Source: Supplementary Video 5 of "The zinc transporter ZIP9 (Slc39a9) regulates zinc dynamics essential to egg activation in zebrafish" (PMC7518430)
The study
The authors made zebrafish lacking ZIP9 (Slc39a9), a zinc transporter that is also a membrane androgen receptor, and compared their eggs and offspring with wild type. They also used fluorescent dyes to follow zinc in and around eggs during activation.

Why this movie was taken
To follow calcium and zinc together in one egg. It shows a representative wild-type, meiosis II-arrested egg stripped from a female and loaded with Fura 2-AM (purple, intracellular calcium; the authors read fluorescence intensity as calcium level). The egg was activated with a 15 µl drop of water containing 50 µM FluoZin-3, a zinc dye that does not enter the egg (green, extracellular zinc). Imaging began after the drop was added. Single merged panel; one image about every 3.4 s for 5 min; a clock is printed in the frames. Scale bar 100 µm.

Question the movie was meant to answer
Do calcium inside the egg and zinc outside it change after activation, and if so where, when, and how are the two related in time?

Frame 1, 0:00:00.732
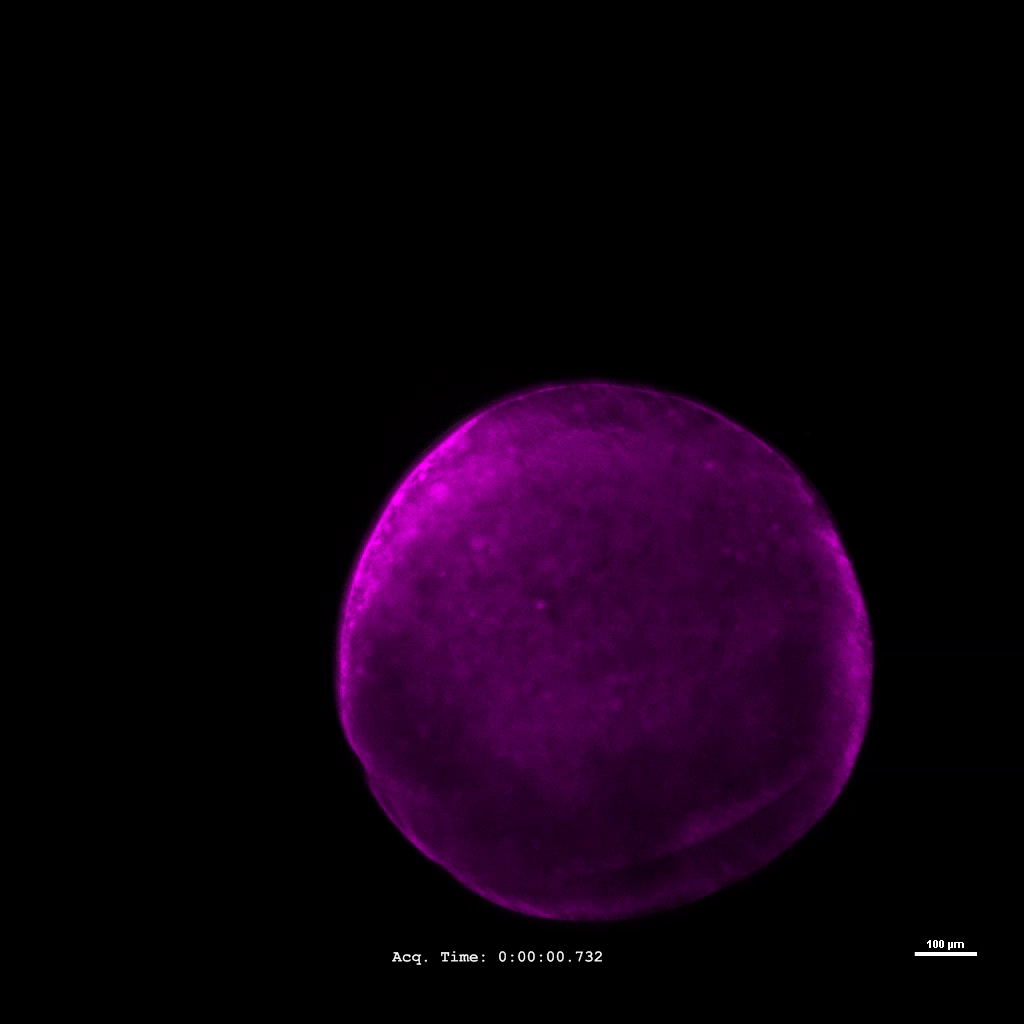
The system is a single zebrafish egg, arrested at metaphase of meiosis II: a yolk-packed cell with a thin rim of cytoplasm, cortical granules docked beneath its membrane, and a close-fitting chorion. In zebrafish, contact with water activates the egg without sperm, whereas medaka eggs need sperm (PMC12173237). From other work, stored calcium is then released as a wave that crosses the egg within about a minute (PMC12173237), usually from the animal pole (PMC8446563). The calcium drives cortical granules to fuse with the membrane; their contents lift the chorion, meiosis resumes and cytoplasm streams to the animal pole. Activated eggs of mammals, amphibians and zebrafish also expel zinc, probably from cortical granules (PMC7423145). Here Fura 2 reports calcium inside, while FluoZin-3 in the water can see only zinc that has left the egg.

At this moment the egg has no detectable zinc around it, and the chorion has not lifted as a clear separate shell. Fura 2 is uneven: strongest in the cortex of one flank, weaker on the opposite flank and dim over the yolk-rich interior. Because the water was already added, the bright flank may be an early calcium rise, but thicker cytoplasm or uneven dye loading could look the same in one frame. Small dark spots within it are probably granules or yolk bodies that exclude dye. Whether this signal spreads will help decide.

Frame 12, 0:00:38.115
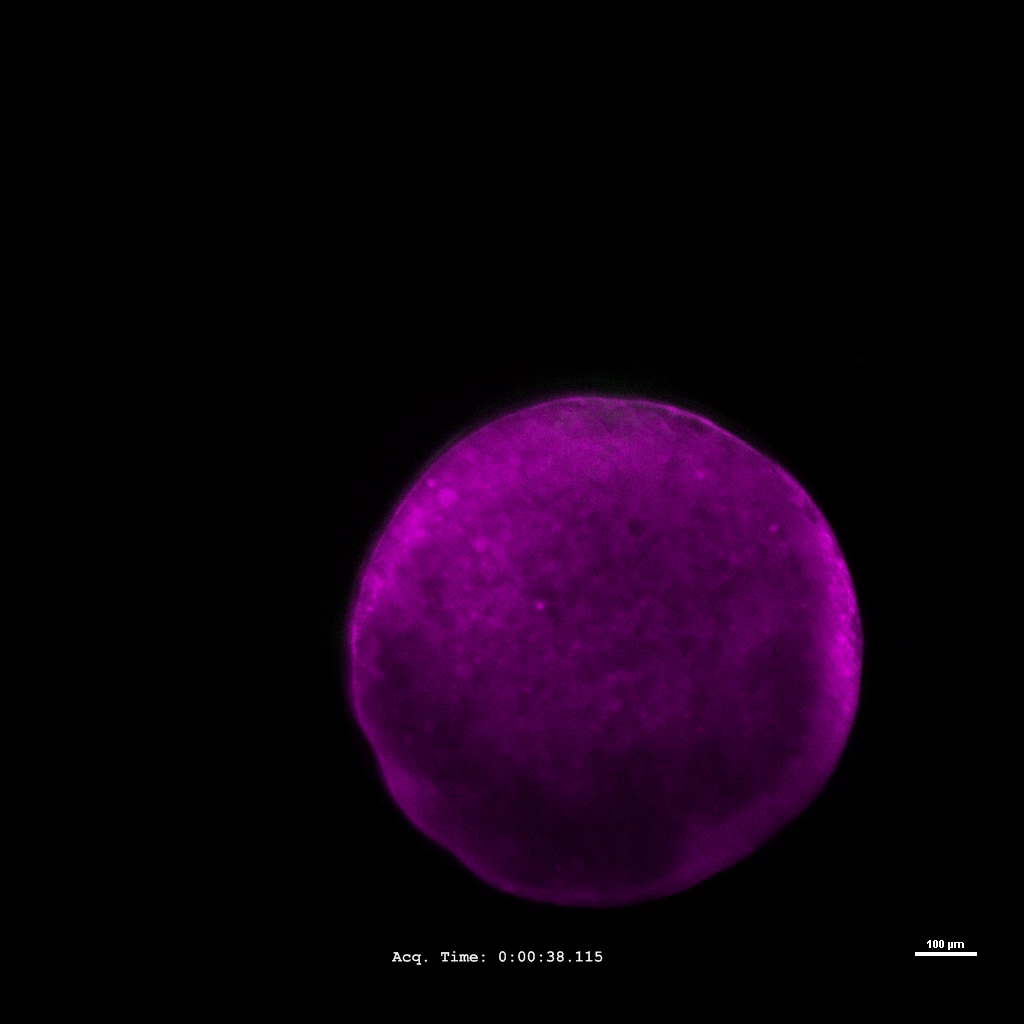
The egg goes through a brief, widespread calcium rise, which favours calcium over a purely static pattern, though the bright flank may also hold more cytoplasm or dye. That flank gains only about 10% and peaks at 11–14 s. The adjoining cortex nearly doubles by 14 s, and the opposite flank gains almost half and peaks last, near 21 s. The flank then fades to below its starting level, while the opposite flank and interior stay brighter than they began. The order of the peaks suits a calcium wave, probably fed by store release. Yet most regions are half-way up within 3–9 s, too close together to resolve a moving front, and a focus or shape change could contribute.

The egg surface also draws inward by roughly 4–5% of its diameter, about 3% of it within 17 s as calcium peaks, and a fold on the lower flank smooths out. Cortical contraction or the egg separating from its chorion could explain this, but no lifted chorion is visible.

FluoZin-3 forms a barely detectable rim on the bright flank from about 10 s. From 35–38 s a stronger but still faint glow lies over and just outside the cortex between the two flanks, where calcium had already risen. If it strengthens, zinc release follows the calcium peak by roughly 25 s, as expected if calcium triggers exocytosis of zinc-containing vesicles.

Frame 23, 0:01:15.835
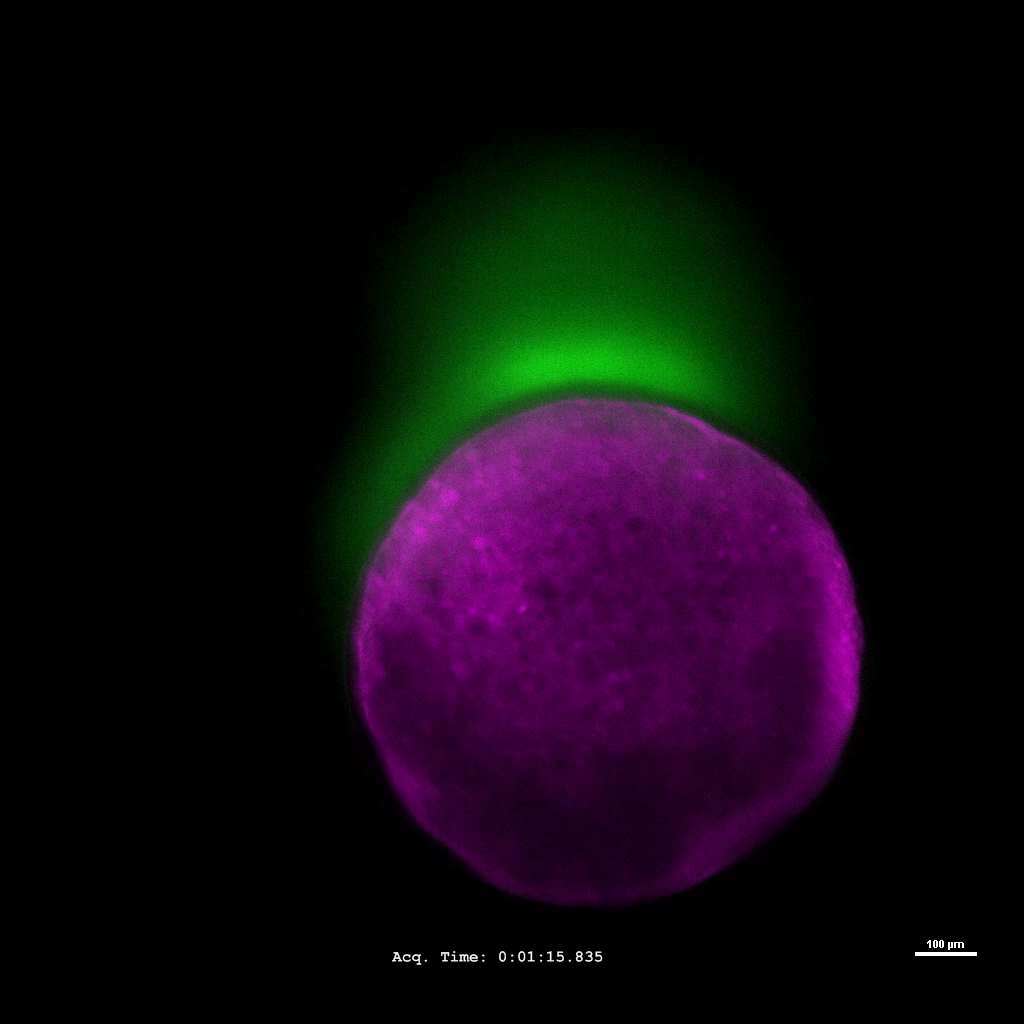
The egg is now expelling zinc from a restricted part of its surface. FluoZin-3 over the cortex is joined by a clear signal in the water by about 45 s, which builds into a plume reaching some 400 µm by 76 s. The plume stays brightest near the egg, suggesting a continuing source rather than one brief puff, and its edge advances at a nearly steady 10–12 µm/s, faster than diffusion alone should manage over this distance, so fluid flow probably helps. From about 60 s zinc also appears along the adjoining flank, the one whose Fura 2 was brightest at the start, while the opposite flank, where Fura 2 also rose, stays dark. Zinc therefore follows calcium in time but does not simply copy its pattern. Release may be spreading over the cortex, or zinc or dye may be unevenly distributed.

Fura 2 shows no second large rise; the cortex near the plume dims modestly. Zinc thus accumulates after the initial calcium increase, consistent with calcium-triggered exocytosis, though timing alone cannot prove causation. A narrow gap, about a third as bright as the plume, separates egg from plume, possibly chorion or perivitelline space with little dye; the vesicles themselves are unresolved.

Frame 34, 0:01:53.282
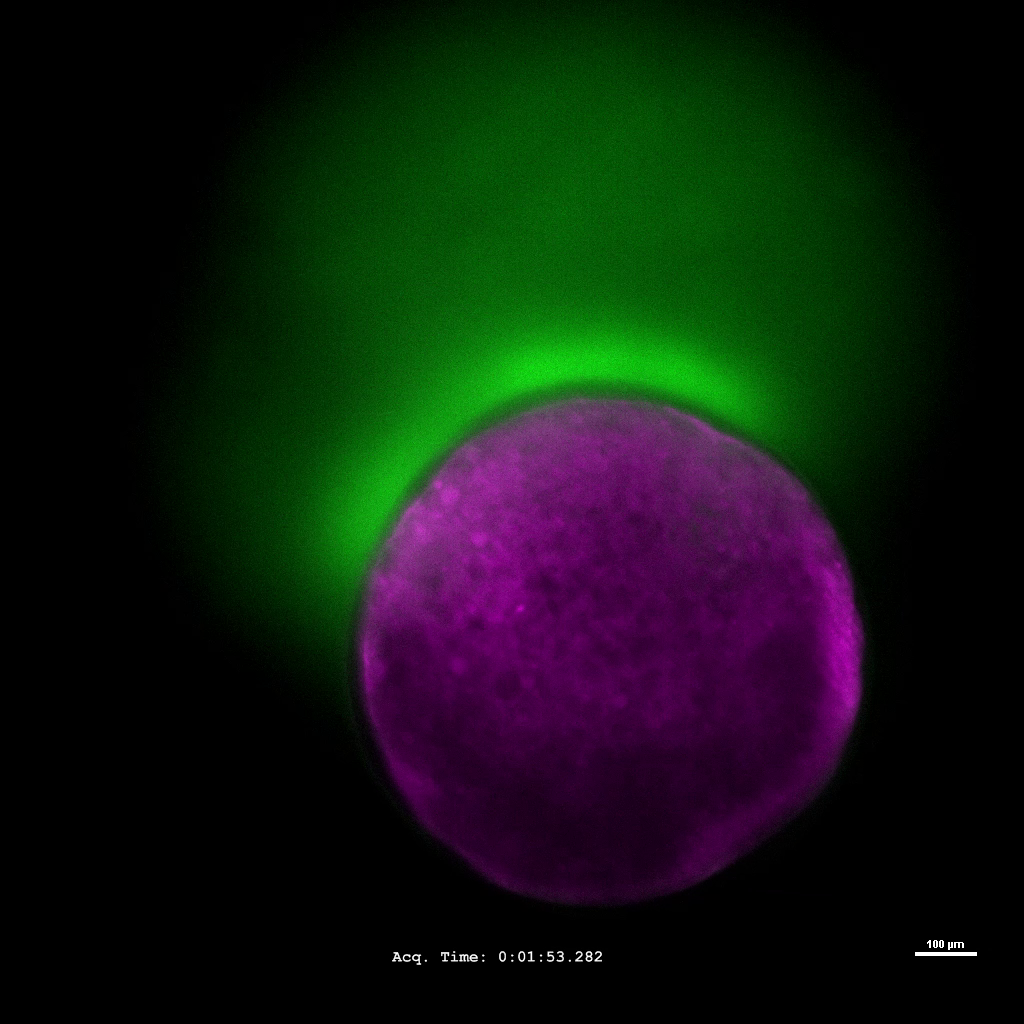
The egg keeps releasing zinc, and the releasing surface now looks broader. FluoZin-3 beside the original site changes little, while the adjoining flank brightens two- to threefold and the near-egg band extends a shorter way around the other shoulder. Because the band stays brightest against the egg as the plume spreads past 600 µm by about 103 s and leaves the field, continuing supply probably offsets zinc loss into the water. That reach seems rather fast for diffusion alone, so fluid flow probably helps. The opposite flank shows only a trace of zinc and the far pole remains dark. A sequence of exocytosis along the cortex could explain this, but so could dye spreading gradually from where the drop met the egg, so the expanding edge may partly be a dye front.

Fura 2 is nearly steady, with no new wave, so zinc accumulation outlasts the early calcium rise. The dim gap persists, and one flank retreats slightly inside a faint outer contour, possibly early separation of the egg from its chorion.

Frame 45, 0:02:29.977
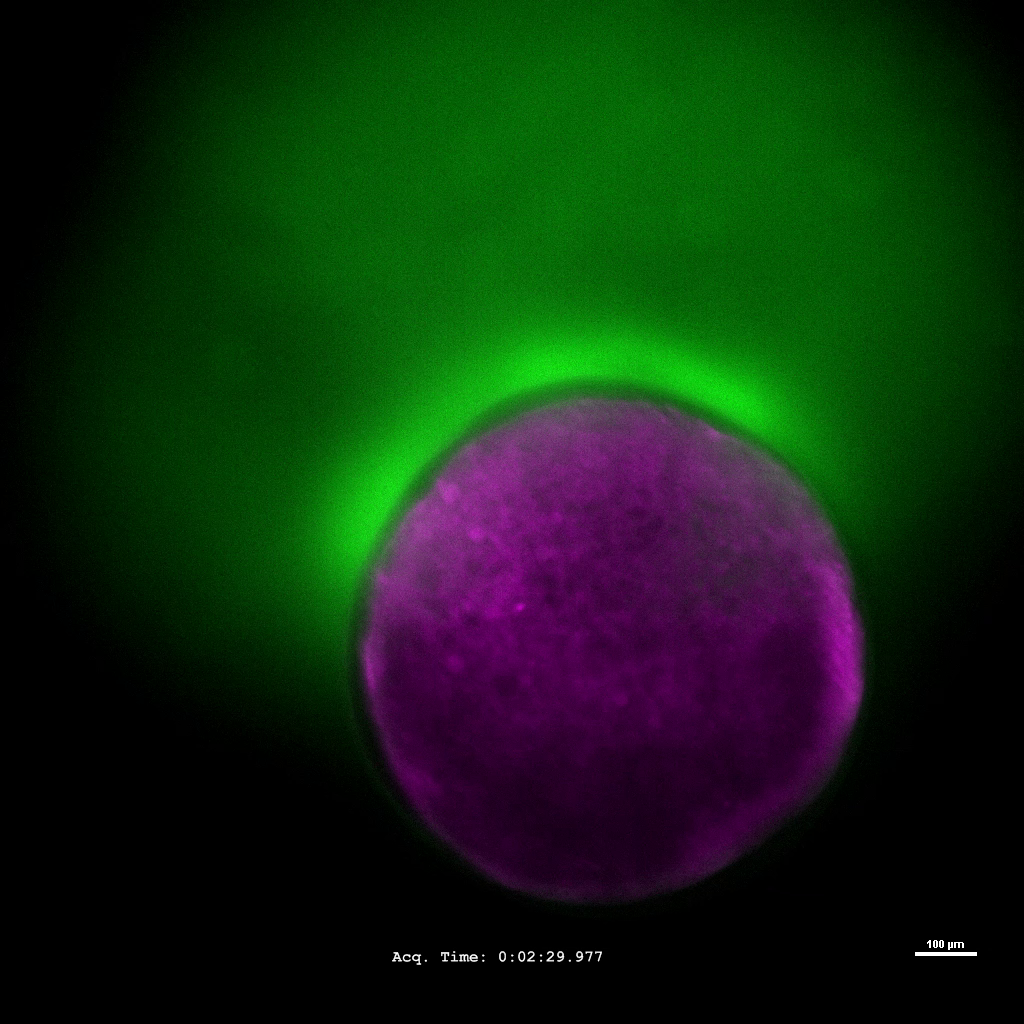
The egg's zinc release is probably tapering or being balanced by loss, rather than accelerating. FluoZin-3 barely changes beside the original release site, while both ends of the near-egg band brighten until they match it, and creep gradually further around the shoulders. The far pole stays dark, so release or dye access is still restricted to one side.

The lateral edges of the zinc-dye signal advance by roughly 200 µm in 37 s, reaching the sides of the field. Water between the band and the outer plume is slightly dimmer, by several percent, than water farther out, which simple diffusion from one steady source would not produce. An early burst carried away by flow could explain this, as could more dye, or dye with background zinc, farther from the egg. The bright band may therefore mark where outgoing zinc meets incoming dye.

Fura 2 declines only slowly, with no second wave to match the continuing zinc signal. The egg nearly keeps its size, but the flank beside the second zinc site withdraws another 5–6 µm while the outer contour stays put, so the gap there widens slightly. The chorion itself does not move outward, and its lifting remains unproven.

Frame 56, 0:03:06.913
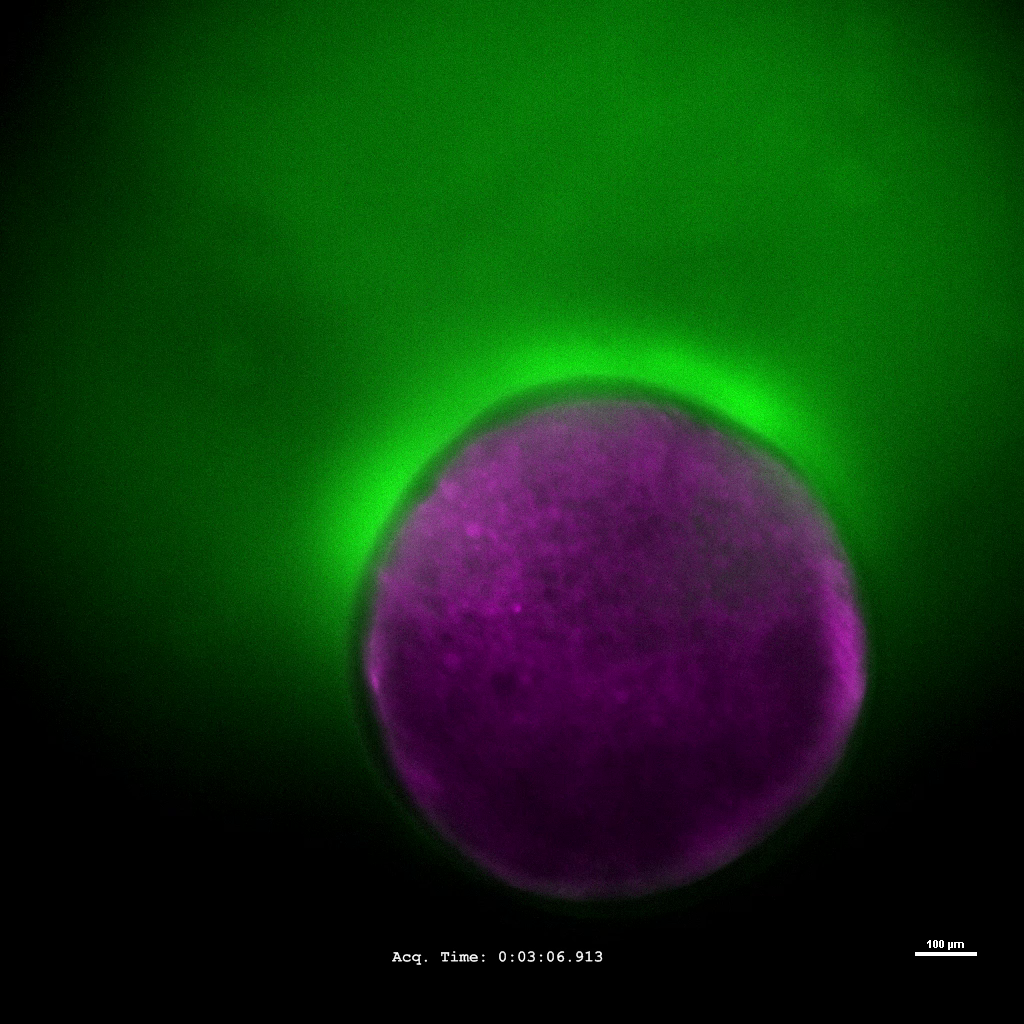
The egg's zinc output looks close to a plateau. FluoZin-3 beside the original release site hardly changes, and the band brightens only modestly on the shoulder it reached later, which is now at least as bright. The surrounding water, by contrast, brightens steadily and the haze spreads roughly another 100 µm past the flank, so the contrast between band and bath shrinks. That fits earlier-released zinc accumulating and mixing outward while new release slows, although dye still arriving from the drop could add to it. The far pole remains almost dark.

The egg pulls slightly further from its envelope. Its flank and lower pole retreat by several micrometres inside an outer contour, probably the chorion, that keeps its place along that flank and beneath the egg, and the gap widens a little. The space therefore opens because the egg withdraws, not because the chorion rises. Granule contents drawing water into the perivitelline space could still help, but an egg shift, continued contraction or focus change is possible.

Fura 2 shows no second wave. A few bright cortical spots fade, which may reflect granule loss or focus.

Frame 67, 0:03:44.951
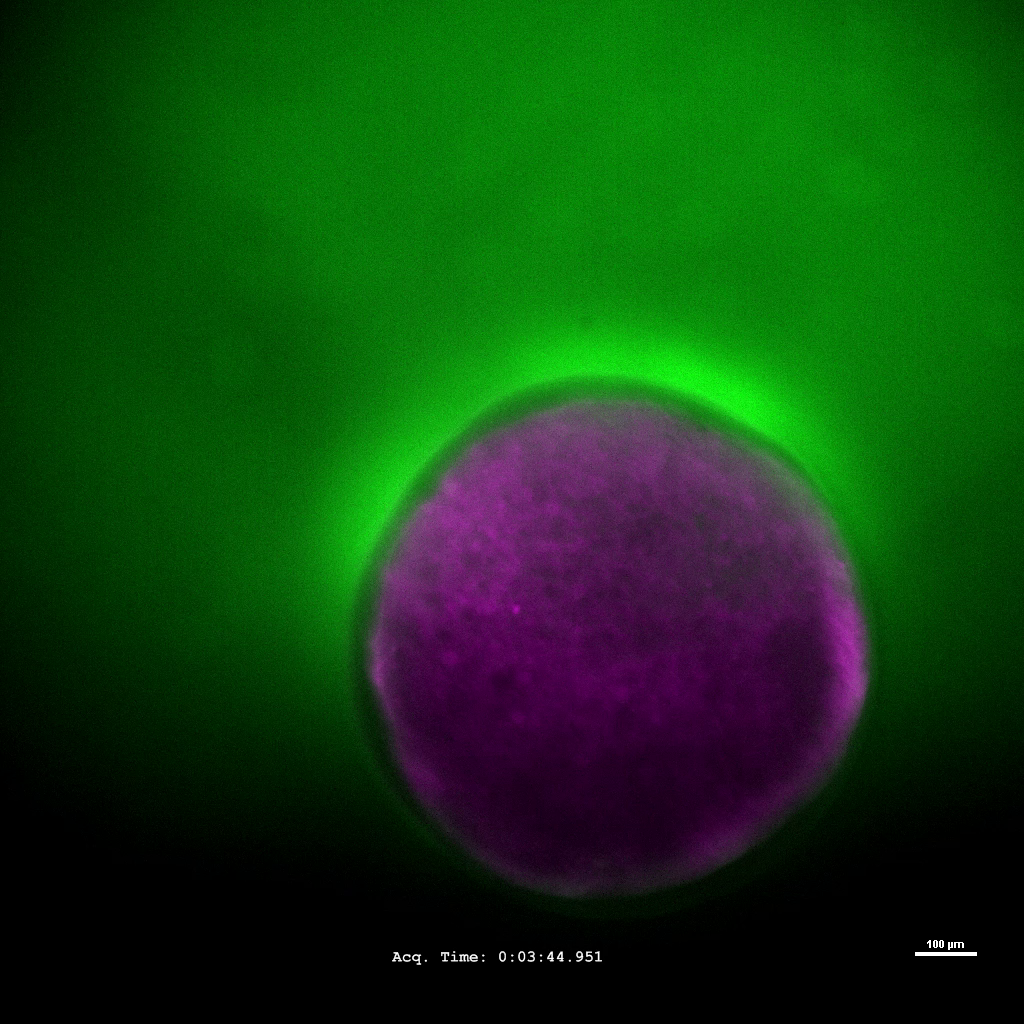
The egg's zinc release now appears to be waning unevenly. Beside the flank that brightened second, the near-egg FluoZin-3 band dims by about 7% and loses contrast, while the band near the original site holds and the other shoulder becomes the brightest part. The bath keeps brightening, and the haze reaches roughly 80 µm farther around the lower flank. Zinc released earlier is therefore probably spreading outward faster than that flank replaces it, although local flow or dye redistribution could also thin the band.

The gap between egg and envelope keeps growing on one side. The lower pole withdraws by about 5 µm and the lower part of the dimming flank by up to 10 µm, while the chorion contour stays in place. The opposite flank moves outward by about 5 µm, so the egg's width is unchanged and most of this change is the egg shifting or changing shape inside its chorion, with little further shrinkage. Perivitelline filling may contribute but is not shown.

Fura 2 shows no second wave. One bright cortical spot gradually disappears while a neighbour persists, which could be loss of a single granule or a focus change.

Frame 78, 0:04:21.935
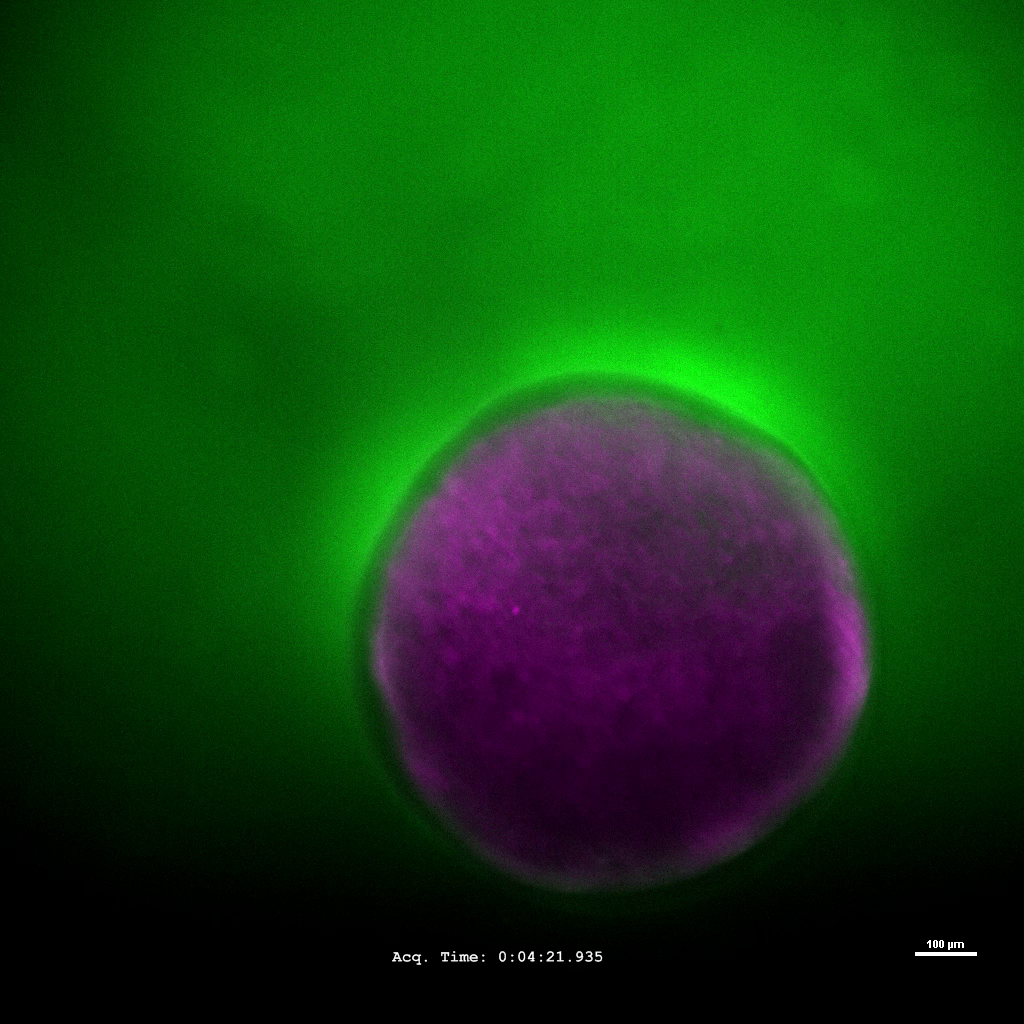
The egg's zinc release continues to wane, most clearly on the flank that brightened second: its near-egg FluoZin-3 band dims by another 7% or so and blends further into the bath. The band at the original site slips only slightly and the shoulder beyond it stays brightest, so local supply or retention probably still offsets loss there. The bath keeps brightening, but more slowly than before, and the haze creeps about 50 µm farther along the lower flank. Zinc is still dispersing while release and loss come closer to balance, though slower dye mixing could look the same. The far pole remains nearly dark.

The egg keeps shifting within its envelope. Its lower pole withdraws by roughly 8 µm, while the opposite flank and its shoulder edge outward by 3–10 µm. The average diameter falls by less than 1%, so a move or change of shape inside the chorion explains most of this, with at most a small part left for perivitelline filling or shrinkage.

Fura 2 shows no second wave. The greyer upper cortex probably reflects zinc-dye light from outside the focal plane, since FluoZin-3 does not enter the egg, rather than lower calcium.

